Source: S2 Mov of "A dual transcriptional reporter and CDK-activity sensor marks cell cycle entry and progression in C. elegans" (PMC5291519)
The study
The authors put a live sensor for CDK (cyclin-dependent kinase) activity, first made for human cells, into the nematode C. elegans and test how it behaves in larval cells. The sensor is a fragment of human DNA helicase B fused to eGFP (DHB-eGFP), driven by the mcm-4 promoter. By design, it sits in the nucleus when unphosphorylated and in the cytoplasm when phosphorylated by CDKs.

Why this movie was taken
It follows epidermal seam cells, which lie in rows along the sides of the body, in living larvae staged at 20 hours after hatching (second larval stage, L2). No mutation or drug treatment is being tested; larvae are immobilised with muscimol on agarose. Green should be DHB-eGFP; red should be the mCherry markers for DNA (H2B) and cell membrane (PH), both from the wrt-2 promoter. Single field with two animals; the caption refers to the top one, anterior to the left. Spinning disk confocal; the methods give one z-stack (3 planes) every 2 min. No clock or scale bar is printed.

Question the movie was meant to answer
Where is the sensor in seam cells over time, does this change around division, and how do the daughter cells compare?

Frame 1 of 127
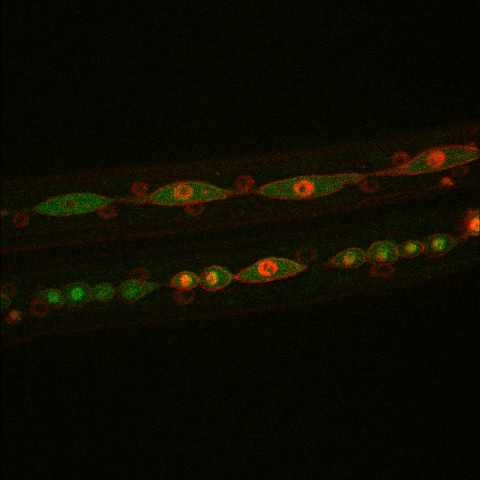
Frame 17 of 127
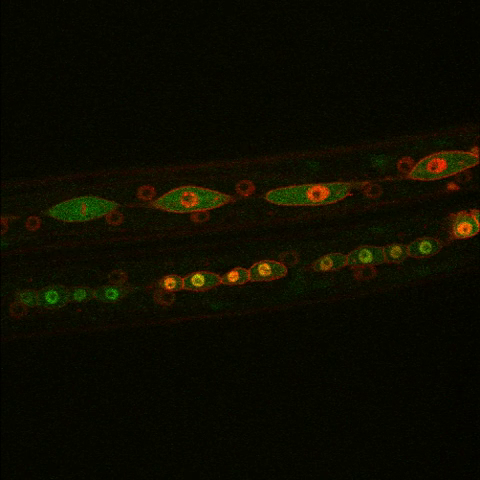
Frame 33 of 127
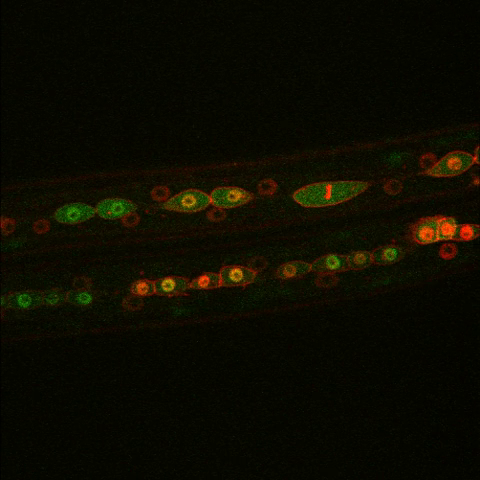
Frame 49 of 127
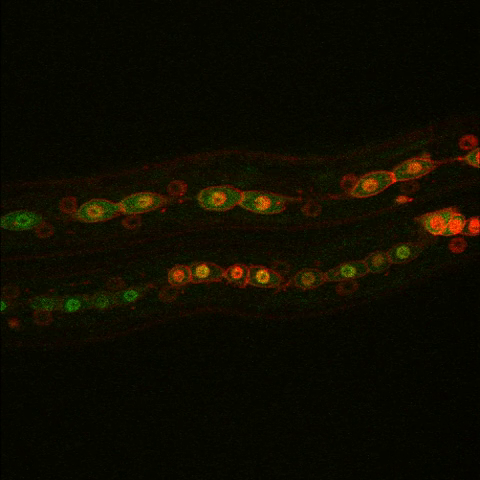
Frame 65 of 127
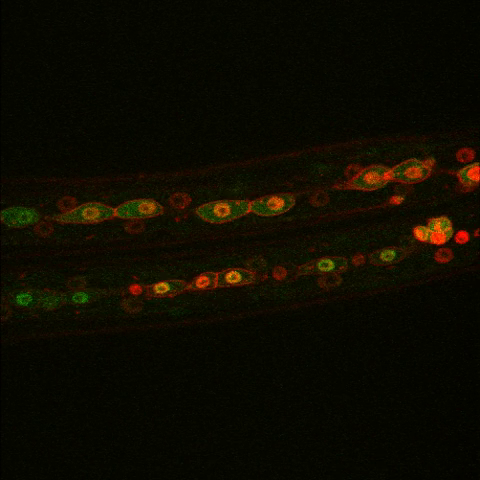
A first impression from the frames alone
Hyp7-fated daughters lose DHB-eGFP gradually, tens of minutes before they lose their membrane outline. Seen: at about frames 8-15 small and large sisters carry comparable nuclear sensor. By about frames 22-37 the alternate small cells are clearly dimmer in sensor than their large sisters, though their H2B nuclei and PH outlines are intact. Outlines vanish only around frames 59-65. The late-born small daughter, which refilled its nucleus by about frame 17, also dims by about frames 26-37, so the decline may follow each cell's own birth. Inference: the loss precedes visible fusion and could be early fate-linked mcm-4 promoter shut-off plus turnover, selective sensor degradation, or slow leakage through tiny pores before the membrane breaks down. H2B is chromatin-bound, so it cannot rule out leakage.

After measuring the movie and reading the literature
Skin-fated worm cells dim their CDK sensor early
In worm epidermis, six of six measured daughter cells of the kind that joins the skin syncytium lost about half of their nuclear CDK-sensor signal while still enclosed by membrane, partly as the published move out of the nucleus and partly as an unexplained fall in both compartments.

What could not be tested comes first: this movie has no CDK inhibition, DNA-synthesis label, promoter readout or full-depth stack. Causes below are inferred.

Seam cells divide unequally. The small anterior daughter copies its DNA and joins the hyp7 skin syncytium; the large posterior sister stays a resting seam cell. The first reader saw the small daughters of the lower larva lose green sensor well before their outline.

That is real. Six of six small nuclei fell to 0.38-0.52 of their early signal; their six sisters kept 0.77-0.92. Red histone label is mostly kept and bleed-through is under about 5 units. Two details need correcting. Only four of six pairs began alike; V4aa and V2aa were already dimmer. And the decline levels off: four of five measurable small cells show no further trend between frames 37 and 57, while V3pa drifts down slowly, much as its sister does.

Only one birth is filmed here. V3p divides at frame 7; its daughters start equal, refill together, and part at about 26-32 minutes. Four of four anterior daughters in S1 Mov dim likewise, though with one off-trend frame in pair D.

Leakage is unlikely. Three of three cells seen to fuse lost their remaining signal with their outline in about one 2-minute frame, one of them judged by eye. V3pa and the V2 cells were not seen to fuse.

The source paper reports the nuclear dimming and explains it: anterior daughters show 'gradually reduced nuclear levels of the sensor and translocation to the cytoplasm' from about 30 minutes, as CDK is activated for S phase. My data agree in ratio: cyt/nuc rose in six of six small cells and in none of their sisters beyond 0.01. In S1 Mov, however, single-frame ratios also rose in two of four posterior sisters.

One result goes against export as the only cause. Export should brighten the cytoplasm, yet it brightened in none of six cells; it fell to 0.60-0.80. In-plane signal per cell fell to 0.58-0.70 of the sister's, more than the roughly 15% change seen in my single geometry control. About a quarter is left over. The stack covers three planes 0.5 micron apart, so growth, flattening, lower synthesis and turnover cannot be told apart, and the paper gives only ratios.

Verdict: observation confirmed in one animal, six pairs; nuclear dimming and its CDK reading already published; a small possible net loss left open.

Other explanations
(1) mcm-4 promoter shut-off with turnover or dilution: fits the fall in both compartments in 6 of 6 cells; against as sole cause: cyt/nuc changes in 6 of 6, and 4 of 5 signals level off. About 30% as a contributor, 10% as main cause; no promoter measurement exists here. (2) Selective degradation: not excluded for the residue; no specific evidence; about 10%. (3) Slow leak through small pores: against: 4 of 5 small cells level off at 35-42 units, and 3 of 3 fusing cells drop to near background in about one frame with the outline. V3pa's slow late fall is not a counter-case because its sister drifts alike. No photobleaching or free cytoplasmic marker; about 4%. (4) Bleaching, focus, bleed-through or unequal inheritance as main cause: sisters share frames; bleed-through under about 5 units; the one filmed birth starts 46 versus 50; unequal inheritance is not excluded for V4aa and V2aa. About 4%. (5) Thin-section geometry or volume growth making the cell sum look lower: open for part (b), about 40%.

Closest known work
PMC5291519 (opened, source): same sensor, same cell type, same sister difference and timing in L3 and L1. Left as new: the same in late-L2 daughters, a cytoplasm that falls rather than rises, the levelling-off, and abrupt loss at fusion. PMC6899014 (passages opened): sensor in L2 symmetric divisions and fusion of small anterior daughters; no level measurement in those passages. PMC4723337 (passages opened): rapid cytoplasmic exchange at hyp7 fusion in embryos, so abrupt loss at fusion is expected. PMC8105389 (passages opened): EFF-1 gathers soon after the anterior daughter is born; no sensor. PMC7880687 (passages opened): later CDK sensor, no hyp7-fated seam daughter result in those passages.

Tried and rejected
Two automatic trackers lost the cells during stage jumps; replaced by hand-placed, peak-snapped positions checked by overlay. Watershed cell masks collapsed on to nuclei; totals not used. A check flank values for some large sisters were inflated by mis-centring (V4ap, V3pp cyt/nuc seemed to rise to 0.48-0.58); re-centred and re-measured in a check, using the lower flank for cyt/nuc, where no sister rises beyond 0.01. My first draft said the dimming was mostly redistribution; a check showed cytoplasm falling in 6 of 6 small cells, so I narrowed this.

